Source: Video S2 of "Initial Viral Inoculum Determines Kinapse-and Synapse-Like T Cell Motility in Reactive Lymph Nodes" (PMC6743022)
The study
The authors inject a low or high dose of the virus LCMV into the foot hock of mice and use intravital two-photon microscopy of the draining popliteal lymph node to follow transferred T cells over the first 72 h of infection.

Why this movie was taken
It shows the low-dose condition (100-1000 pfu of LCMV clone 13) 24 h after infection. C57BL/6 mice received three T cell populations one day before infection: polyclonal control T cells (white), P14 CD8+ T cells specific for an LCMV gp33-41 peptide (green) and SMARTA CD4+ T cells specific for an LCMV gp61-80 peptide (blue). High endothelial venules, labelled with an anti-PNAd antibody, are orange. Antigen-presenting cells are not labelled. Single panel, rendered from z-stacks of 11-16 images 4 µm apart, taken every 20 s; the printed clock (min:s) runs from 00:00 to 29:40. Scale bar 20 µm.

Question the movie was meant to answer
How do control, P14 and SMARTA T cells move in the lymph node at this stage, and do the three populations differ?

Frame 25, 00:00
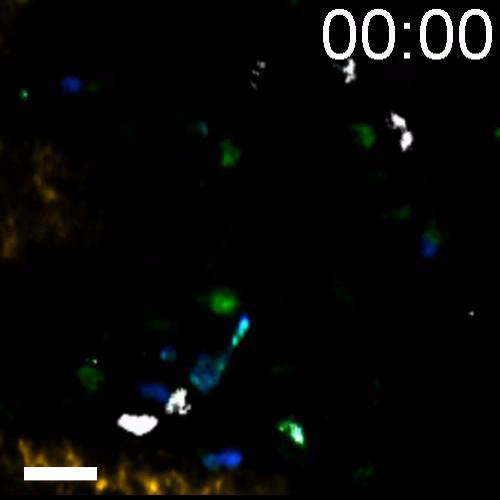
The paracortex of the draining lymph node is where T cells that enter through high endothelial venules search for antigen. From other work, naive T cells crawl over the stromal network at roughly 10 µm/min, guided by CCR7 ligands and touching many dendritic cells. Recognition of peptide-MHC usually slows or stops them so that signalling can build up. P14 cells need gp33-41 on MHC I and SMARTA cells gp61-80 on MHC II; the polyclonal controls share the tissue but mostly ignore LCMV, so they report baseline motility. A specific slowing would therefore suggest antigen presentation, here 24 h after a low dose, when presenting cells may be scarce.

At the start, all three populations are already in the parenchyma, with PNAd-positive venules along two borders. Several P14 cells are compact and rounded, about 7-8 µm across, while a control and a SMARTA cell near a venule are elongated, as migrating cells often are. The populations are sparse and mixed, with no large P14 or SMARTA cluster. One SMARTA cell abuts P14 signal, perhaps by chance. A larger body with a thin process carries mixed signal and might be an autofluorescent or dye-laden resident cell. Shape alone cannot establish arrest; the tracks must.

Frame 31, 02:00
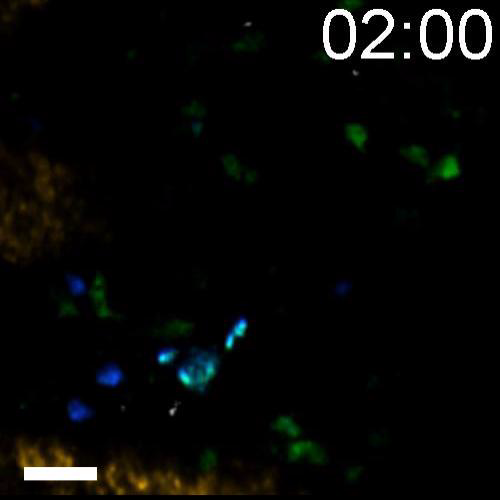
Most T cells are still surveying rather than stopping, with no clear LCMV-specific arrest. One control cell travels about 18 µm in 80 s (near 14 µm/min) before leaving the field, and a SMARTA cell beside the lower venule moves at a similar pace. The SMARTA cell that touched P14 signal appears to continue alone for roughly 25 µm, favouring a chance encounter.

Motility varies within each population. One P14 cell barely moves, whereas another enters from the field edge and changes shape as it crawls. Two SMARTA cells drift slowly and come close before separating, perhaps while probing local stroma or unlabelled dendritic cells. Controls pause too: the elongated cell by the venule rounds up in place, then disappears, probably by moving out of the imaged depth. A two-minute pause therefore cannot be equated with antigen recognition.

The mixed-signal body stays put, supporting a resident cell.

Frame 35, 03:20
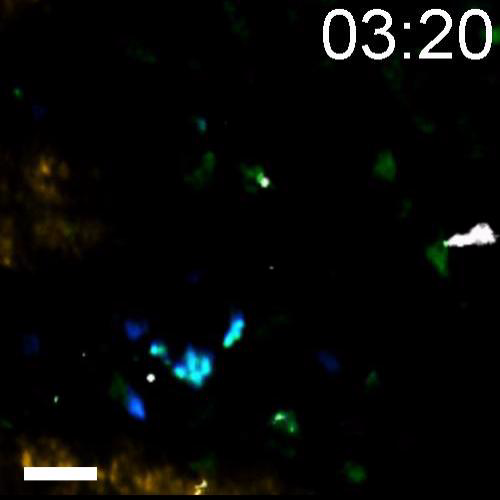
Both LCMV-specific populations are still surveying: P14 and SMARTA cells reach speeds usual for naive T cells, so arrest is not general. A P14 cell thins and crawls about 25 µm in 80 s (near 19 µm/min), while another covers only about 11 µm. One SMARTA cell advances steadily for about 20 µm. Another covers a similar distance but stretches, dashes and then nearly pauses, the stop-and-go crawling expected of cells probing the stromal network.

A control cell enters and extends a narrow end that abuts the fast P14 cell. This is probably a chance crossing; one frame cannot show a stable contact. Near the lower venule, one P14 cell lingers, perhaps from slow local sampling.

The mixed-signal body remains anchored but becomes lobed, and a thin bridge now seems to link it to a neighbouring fragment, consistent with a resident cell moving its processes. A P14 cell skirts it and is then lost, without visible arrest; whether it presents antigen is unknown.

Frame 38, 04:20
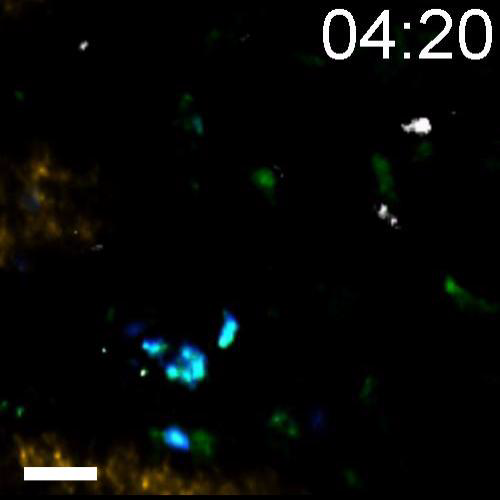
Most T cells are still surveying, and slowing remains unselective. A SMARTA cell near the lower venule crawls about 15 µm in 60 s with a P14 cell close behind, then rounds and nearly halts beside another P14 cell. The two moving cells may be following the same stromal strand, or be projected together from different depths. A shared presenting cell is possible, but a 20 s pause is weak evidence. Two other SMARTA cells cover about 16 and 22 µm, the faster heading toward the upper venule, while a third, beside the mixed-signal body, barely moves.

The control-P14 contact breaks within about 40 s. The control crawls on roughly 23 µm and the P14 cell stretches away in another direction, supporting a chance crossing. Several other P14 cells change shape with little net travel, but so does a second control, which stays nearly in place for 40 s. Slow sampling thus does not require LCMV antigen.

The mixed-signal body and its elongated neighbour stay anchored, probably both resident.

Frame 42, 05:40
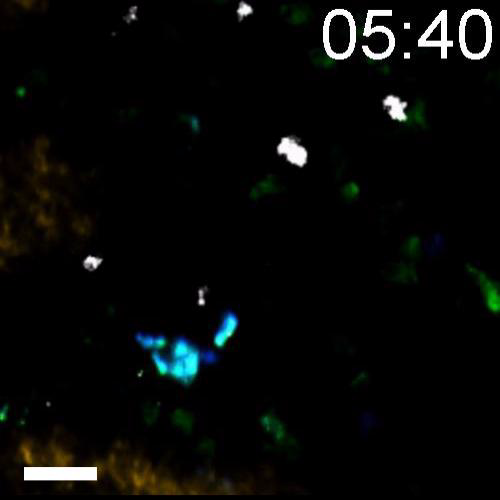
Most T cells keep surveying, and stop-and-go behaviour still cuts across antigen specificity. The SMARTA cell that had halted beside P14 cells stays rounded for another 20 s, then elongates and crawls toward the lower venule at about 16 µm/min before its signal is lost there, probably out of depth. Its pause was therefore brief, which argues against a stable antigen stop. A P14 cell stays alongside it until 05:20.

Controls span the whole range. One stretches and runs about 30 µm in 80 s (near 23 µm/min), while another beside the upper venule moves only about 4 µm. A P14 cell in mid-field reshapes but stays within a few micrometres, as does another above the lower venule. Both could be sampling unlabelled dendritic cells, but the equally slow control shows that LCMV antigen is not required.

A dim SMARTA cell now lingers near a P14 cell, too briefly to imply a shared presenter. SMARTA signal also appears against the anchored mixed-signal body, either a passing cell or a process of the body itself.

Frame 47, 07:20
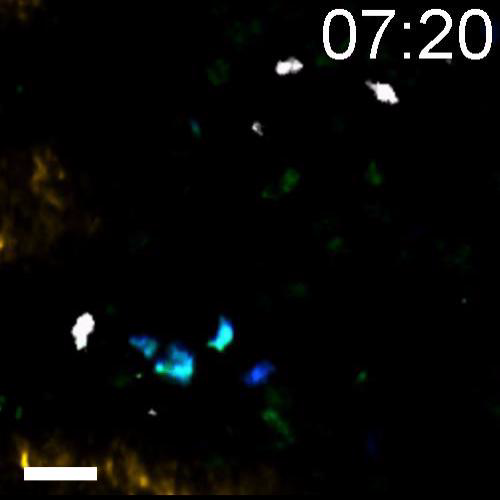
The T cells are still surveying, and the mixture of fast and slow cells remains independent of LCMV specificity. The SMARTA signal against the anchored mixed-signal body is now best read as a separate cell rather than a process of the body: it pulls clear, covering about 15 µm in 100 s (near 9 µm/min) with its fastest step around 06:40-07:00. If it was sampling that body, the contact did not hold it.

Controls again span the range. One crawls about 23 µm (near 14 µm/min), stretching to roughly 15 µm and then shortening, as amoeboid migration would produce. Another shifts only about 5 µm, rounding before it extends a thin process; the P14 cell touching it separates within 20 s, probably another chance crossing.

One P14 cell drifts about 8 µm in the last 60 s, while a mid-field neighbour reshapes nearly in place. The lingering P14-signal cell above the lower venule stays put throughout. It is the best candidate for prolonged sampling, but its speckled, partly mixed signal also allows a resident cell.

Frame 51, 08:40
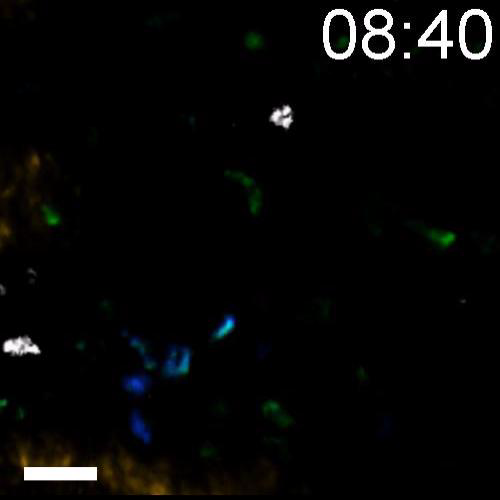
Surveillance continues, and SMARTA cells still move past the mixed-signal body without being held. One emerges beneath it and covers about 20 µm in 60 s, speeding up in the last step. A second appears near the lower venule at 08:20, so the final identities could be swapped, but neither stops. The SMARTA cell that had pulled clear of the body now nearly halts, then fades, probably out of depth.

Controls show the same intermittency. One gradually accelerates toward the field edge, averaging about 13 µm/min. Another first lingers, then its signal breaks into a string and gathers about 14 µm away, perhaps a cell stretching through a tight gap.

A mid-field P14 cell, earlier almost stationary, shifts roughly 12 µm and stretches into an arc, arguing against firm arrest there. Another stays within a few micrometres for 60 s, rounding then elongating, a candidate for local sampling. A third creeps across PNAd signal; whether it is in the venule wall or only overlies it is unresolved.

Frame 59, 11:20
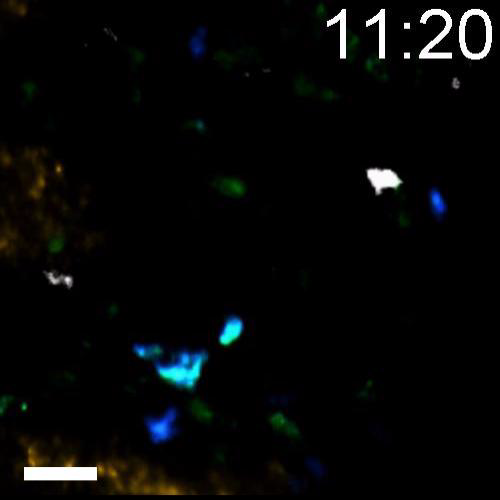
Surveillance continues, and P14 cells now include both one of the movie's quickest cells and one of its stillest. A P14 cell crawls about 36 µm in 100 s (near 21 µm/min), whereas the P14 cell above the lower venule shifts only about 4 µm in 160 s. That cell remains the best candidate for prolonged sampling, though a resident cell is still possible. The mid-field P14 cell reshapes and hops about 7 µm, but ends only about 5 µm from its start.

A control creeps at first, then stretches to about 14 µm and runs, averaging 17 µm/min over the last 80 s. A SMARTA cell beneath the mixed-signal body backs away and then turns toward the lower venule, covering 20 µm in 100 s. Another follows the venule border, pausing briefly around 09:40-10:00. Both are probably exploring stroma.

The mixed-signal body and its neighbour stay anchored while extending or thickening, as resident cells might; their brightening could partly be a depth shift.

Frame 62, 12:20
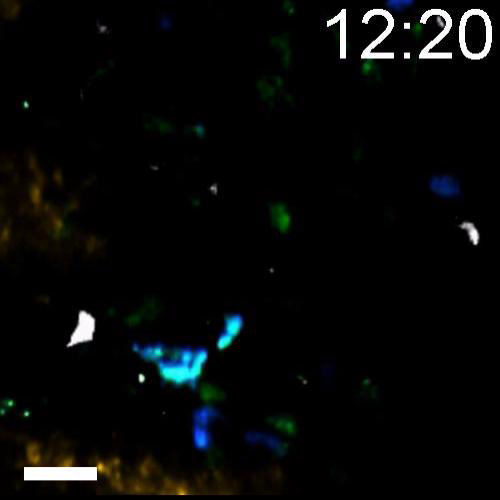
Surveillance continues, and the mid-field P14 cell, which had mostly reshaped in place, now moves off. It accelerates over the minute and covers about 16 µm, which weakens the case for a stable antigen stop. A P14 cell above the lower venule still shifts barely 1 µm. A SMARTA cell crawls 15 µm up to it and then alongside it, too recently to suggest a shared presenter.

Another SMARTA cell meets a P14 cell beneath the mixed-signal body. It travels about 12 µm, then stretches toward the lower venule while the P14 cell creeps closer to the body. The body could be a common surface for both cells, but no lasting contact is shown.

One control runs about 28 µm/min, brushing past a SMARTA cell that moves only about 5 µm. Another advances 15 µm, rounding and then tapering. The mixed-signal body stays anchored, and its elongated neighbour narrows at the middle, probably a resident cell changing shape.

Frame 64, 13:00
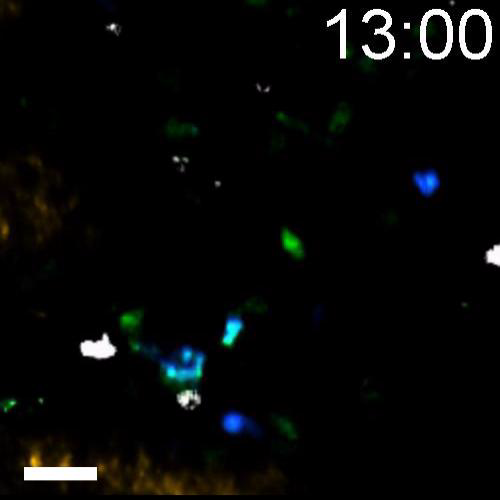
Surveillance continues, and the resident mixed-signal body is now approached by cells of more than one specificity, which makes it look like a shared landmark rather than an LCMV-specific stop. A control comes into the imaged depth directly beneath it, growing from a speck to a rounded cell in 20 s, while the P14 cell there is lost. Another P14 cell brightens above it and extends a thin process toward its arm; contact is plausible but unproven. The body stays anchored but dims, perhaps partly from a depth shift.

The mid-field P14 cell keeps crawling, elongated, at about 11 µm/min, further weakening the case for an antigen stop. The P14 cell above the lower venule remains nearly in place. Of the two SMARTA cells near it, both still at first, one bright rounded cell with a dim tail remains. They may have converged, or one left the depth, so the fast hop of 8-10 µm cannot be assigned.

One control turns toward the body; another reaches the field edge.

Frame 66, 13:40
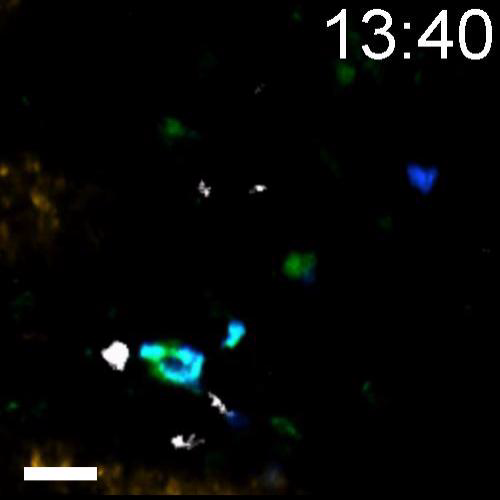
T cells keep surveying, and a P14 cell now lies along the anchored mixed-signal body while the controls beside it do not visibly settle. The P14 cell above it spreads over its arm and underside by 13:20-13:40; contact is likely, though the two could sit at different depths. The body re-brightens, so its earlier dimming was partly a depth shift. Together they look like a closed ring about 18 µm across, but P14 signal fills the gap and the body's own signal stays an open cup. The control beneath it loses its rounded signal within 20 s; the thin, string-like control nearby at 13:40 may be the same cell squeezing away, or another entering the imaged depth. A second control creeps only about 5 µm toward the body, rounding a few micrometres short of its arm.

The mid-field P14 cell rounds up while still moving about 6 µm. A dim SMARTA cell crawls about 11 µm to its edge, accelerating in the last step; a shared presenter is only a guess. Another SMARTA cell reshapes without travelling. Near the lower venule, the earlier "tail" was probably a second SMARTA cell: a dim cell separates toward the vessel while the bright one barely moves and fades. The adjacent P14 cell stays put.

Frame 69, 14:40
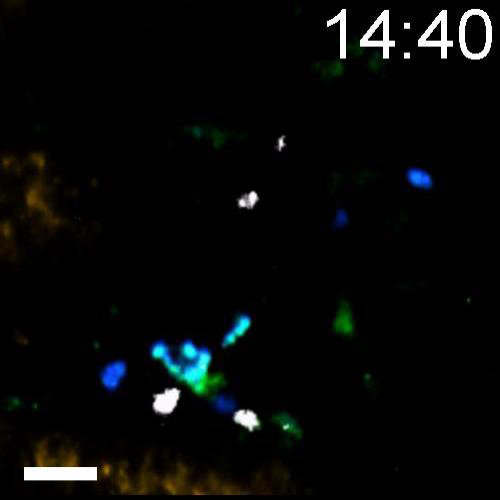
The T cells keep surveying, and the pairing of the mid-field P14 cell with a dim SMARTA cell proves transient, which weakens the guess of a shared presenter. They begin to part by 14:00 and crawl off in opposite directions. Each covers about 18-19 µm in 60 s, leaving them nearly 28 µm apart.

Around the anchored mixed-signal body, traffic remains unselective. P14 signal shifts from its lower-left edge along its underside and emerges on the other side by 14:40, still against it. This is probably the P14 cell that had spread over the body, sliding along it without stopping. A process of the body is less likely, because the body's own signal keeps its cup shape while the P14 signal travels. A SMARTA cell comes into the imaged depth beside it and moves only a few micrometres, while another crosses a control and creeps toward it. Two controls beneath it shrink, then one large rounded cell remains, so their identities are uncertain.

A SMARTA cell farther away reshapes but still does not travel, as does the P14 cell above the lower venule. Both remain candidates for local sampling.

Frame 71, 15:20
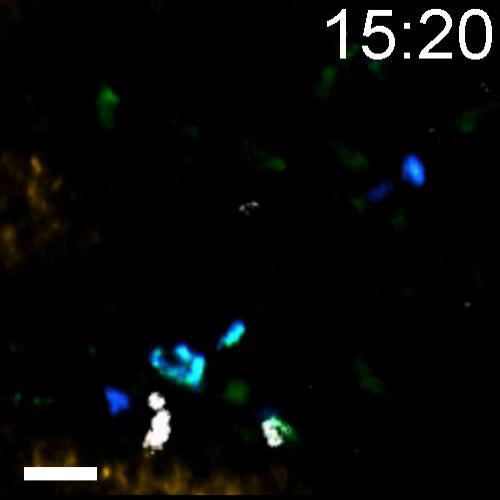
Surveillance continues, and traffic near the resident mixed-signal body disperses. The P14 signal along its underside is now best read as a separate cell, because it pulls clear by 15:20, having moved only about 7 µm in 40 s, mostly in the last 20 s. The dim SMARTA cell beside it leaves faster, at about 19 µm/min. If either sampled the body, neither was held.

That SMARTA cell reaches the still P14-signal cell above the lower venule, and a control now overlaps it. A polyclonal neighbour favours a shared path or surface over LCMV-specific clustering. Another control first barely moves, then extends about 17 µm toward the venule as two joined lobes, either one cell squeezing through a constriction or two cells touching.

The mid-field P14 cell probably accelerates to about 25 µm/min while fading out of depth. Its former dim SMARTA partner crawls 13 µm toward the nearly stationary SMARTA cell without reaching it, and a P14 cell enters the imaged depth near the upper venule.

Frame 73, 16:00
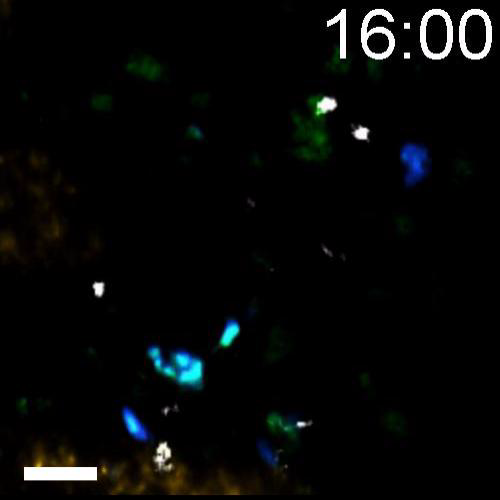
T cells keep surveying, but brief same-specificity meetings now form away from the mixed-signal body. The dim SMARTA cell crawls about 8 µm to the slow SMARTA cell, and by 16:00 their signals probably merge. At least two P14 cells appear to converge in mid-field into a patch over 10 µm long. Both could reflect a shared presenter, but two controls emerge into the imaged depth nearby, one overlapping P14 signal, so an antigen-driven cluster is not established.

Elsewhere cells travel freely. One P14 cell near the upper venule covers about 16 µm, and the one that left the body accelerates over a similar distance while dimming. A SMARTA cell elongates toward the lower venule, averaging 12 µm/min.

The earlier two-lobed control was more likely two cells: the lobes separate, one fading in place while the other moves about 7 µm to the venule border. The control on the still P14-signal cell leaves or changes depth, favouring a passing encounter.

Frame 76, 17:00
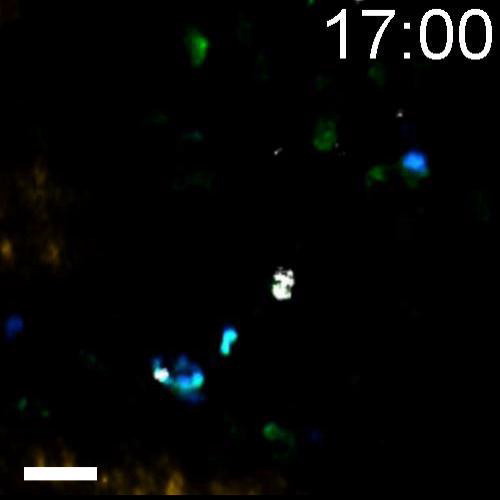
T cells continue to survey, and the mid-field P14 grouping proves brief. One compact P14 cell remains, shifting only a few micrometres, while other P14 signal appears beside the stationary SMARTA cell from 16:40 and partly underlies it by 17:00, as that SMARTA cell rounds up. A shared presenting cell is possible, but 20 s of contact is weak evidence. The two controls there shrink to specks, probably by leaving the depth.

The mixed-signal body again attracts unselective traffic. A dim SMARTA cell crawls about 13 µm in 40 s to its underside, and a control comes into depth on its arm by 17:00. Another control nears its elongated neighbour, speeding up to about 20 µm/min.

The control thought to have left the still P14-signal cell had probably only changed depth, since control signal overlaps that cell again at 16:20, then vanishes by 17:00. Lingering there therefore does not require LCMV specificity. A P14 cell near the upper venule crawls about 15 µm, slowing in the last step.

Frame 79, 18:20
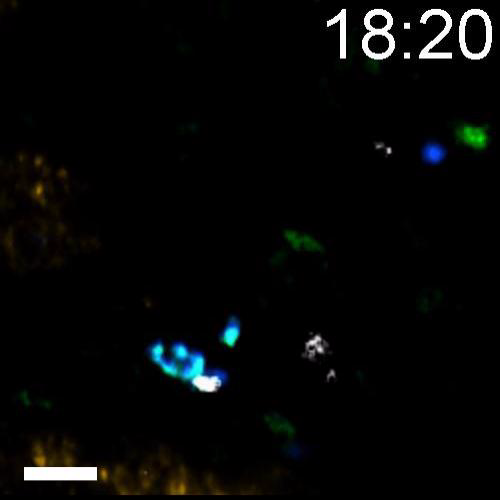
The T cells continue surveying, and the SMARTA-P14 contact seen at 17:00 does not hold. The P14 signal trails off to one side by 17:20. It is then best followed as an elongated P14 cell that moves clear and rounds up about 12 µm away at 18:20, while the rounded SMARTA cell shifts only about 6 µm. This weakens the idea of a shared presenter, though the SMARTA cell itself may still be sampling locally.

At the anchored mixed-signal body, the control on its arm is gone by 17:20. A control, either that cell or another, lies beneath the body by 18:00, touching the SMARTA cell there. Both then creep about 3 µm together in 20 s, more like a shared path or surface than an LCMV-specific stop.

A second control pauses, dashes at about 23 µm/min, then slows and fragments, probably leaving the depth. A newly visible P14 cell crawls near 20 µm/min, whereas the one above the lower venule stays put as a dim SMARTA cell edges closer.

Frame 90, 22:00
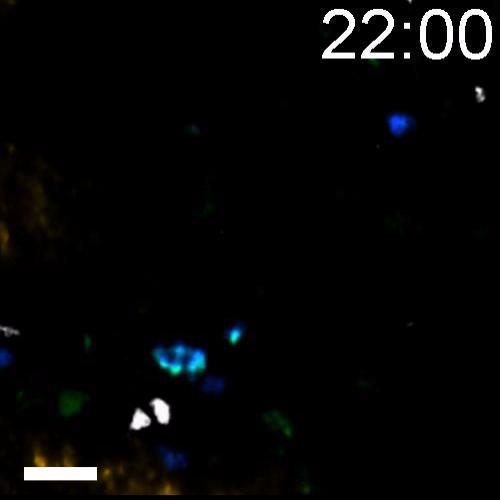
The T cells keep surveying, though one SMARTA cell lingers at the mixed-signal body longer than its control neighbour. The control moves about 9 µm away by 19:00, while SMARTA signal stays on the underside until 19:40, roughly three minutes after that cell arrived. This could be prolonged sampling, but it is gone by 20:20, so firm arrest is not shown; the dim SMARTA cell there at 22:00 may be the same or a new one. P14 signal stretches past the elongated neighbour, then moves along the body's upper side near 16 µm/min without settling.

Along the lower venule, a SMARTA cell leaves the still P14 cell and crawls about 33 µm, fastest at 19:40-20:20 (near 16 µm/min). Control signal overlaps it at 20:20 and 21:20, but by 22:00 two compact controls lie apart from it, favouring a shared route.

The slow SMARTA cell near the upper field edge drifts only about 12 µm over the interval. A P14 cell abuts it at 19:40 and is gone by 20:20, so local sampling remains possible without a lasting pairing.

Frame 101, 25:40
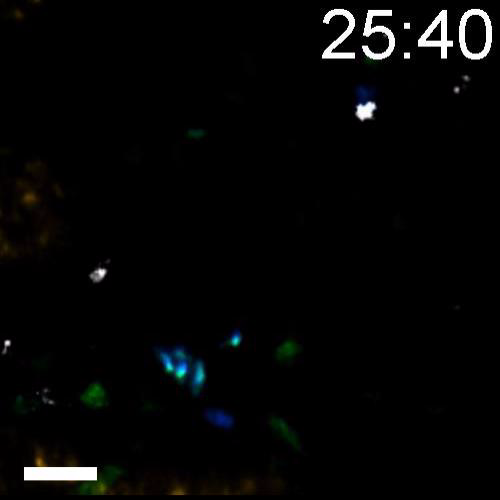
The T cells keep surveying, and a P14 cell and a control both travel while the still P14-signal cell near the lower venule holds its place. The travelling P14 cell crawls in from the field edge at about 19 µm/min and stretches between two controls by 22:40, before its signal is lost by 23:00. The still P14-signal cell stays within about 3 µm throughout, dim at times, so prolonged sampling or a resident cell both remain possible. A third P14 cell creeps down past the mixed-signal body and rounds up. A control overlaps it from 24:20 to 25:00, then is reduced to fragments apart from it.

Another control touches a SMARTA cell at 23:00-23:20, separates within 20 s, then squeezes past the body, stretching and reaching about 20-30 µm/min before slowing. The SMARTA cell creeps toward the body, then turns away by 25:00, so the body holds neither.

The slow upper SMARTA cell speeds up after 23:00, crawling about 17 µm in 80 s (near 13 µm/min), then turns partly back, which argues against firm arrest. A control stays beside it from 24:20 to 25:40, favouring a shared surface over an LCMV-specific contact.

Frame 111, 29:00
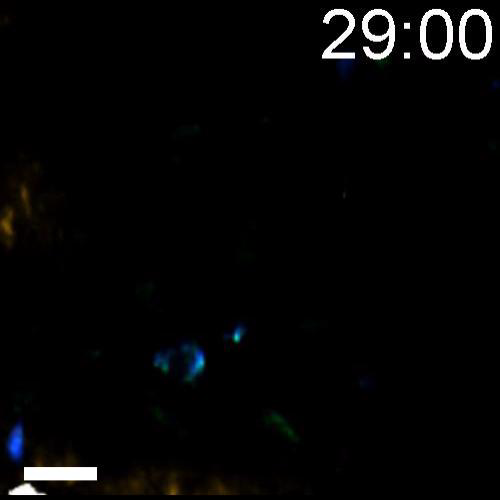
The T cells keep surveying, and an LCMV-specific cell leaves the mixed-signal body at full speed. The SMARTA cell beneath it starts near 11 µm/min, runs at about 22-25 µm/min from 26:40 to 28:20, then slows as it nears the field edge, covering almost 60 µm. A second SMARTA cell moves near 15 µm/min and exits. A control first creeps, then accelerates similarly before exiting, so stop-and-go again cuts across specificity.

The pairing of the upper SMARTA cell with a control ends by 26:20: the SMARTA cell shifts about 6 µm, while the control fades to specks, probably leaving the depth. P14 signal reaches the top of the body at 28:00 and stays against it, stretching into a thin tail by 28:40, then is clear of it by 29:00, so any contact lasts under a minute. The body stays anchored, opening into a ring and then two dimmer lobes.

The elongated P14-signal cell near the lower venule stays within about 2 µm for over three minutes, while a dim SMARTA cell beside it at 27:20-27:40 is soon lost. It remains the best candidate for prolonged sampling, though it could be a resident cell.

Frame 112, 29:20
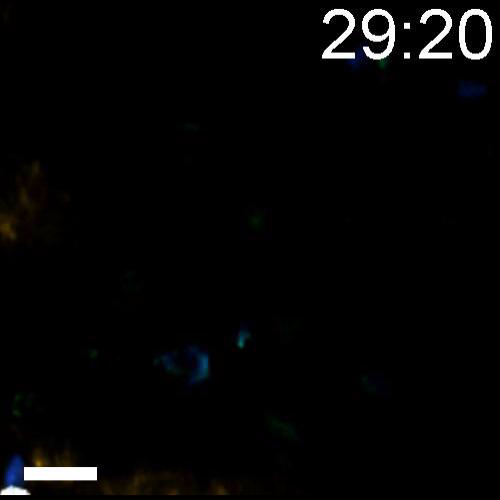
The T cells keep surveying in the last 20 s interval. The SMARTA cell near the field edge had only slowed briefly: it stays elongated and covers about 8 µm (near 24 µm/min) to reach a control at the lower border. That control shifts only about 3 µm. Their apparent contact is new and the partner is polyclonal, so a shared exit route is likelier than a common LCMV presenter.

Another SMARTA cell enters at the opposite edge, advancing about 6 µm, and a rounded P14 cell comes into the imaged depth in mid-field. The upper SMARTA cell moves roughly 3-5 µm closer to a P14 cell, but the clock partly hides both.

The elongated P14-signal cell near the lower venule does not measurably move, so prolonged sampling or a resident cell both remain possible. The mixed-signal body stays anchored while its lobes draw into an open ring, as resident processes might; a depth shift could contribute.

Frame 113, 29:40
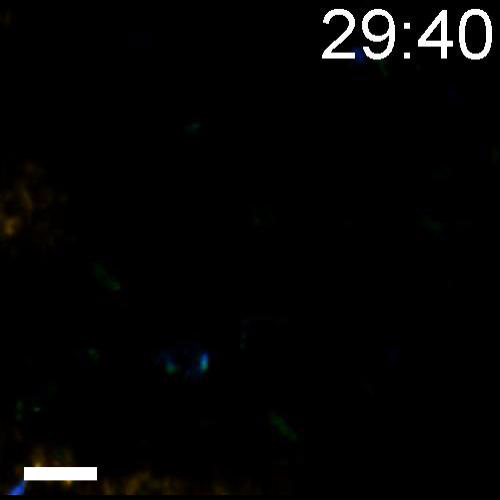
The T cells are still surveying as the movie ends. The SMARTA cell at the lower border was not held by the control it had reached: it shifts a further 4-5 µm or so and is now cut off by the field edge, while the control is no longer visible, which favours a shared exit route.

Elsewhere, the mid-field P14 cell and the SMARTA cell that had just entered fade, while two elongated P14 cells come into view. The neighbour of the mixed-signal body dims sharply and the body's ring breaks into two lobes. The anchored venules dim too, so a depth shift with general signal loss is likely, and the lobes need not be moving processes.

The elongated P14-signal cell near the lower venule again stays put, remaining a candidate for prolonged sampling or a resident cell. Overall, all three populations mix running and pausing, with similar median step speeds of about 9-10 µm/min where cells can be followed, and no LCMV-specific clustering or general arrest. That would fit scarce presentation at this dose and time, but unlabelled presenting cells and incomplete tracks cannot exclude small speed differences or rare specific contacts.

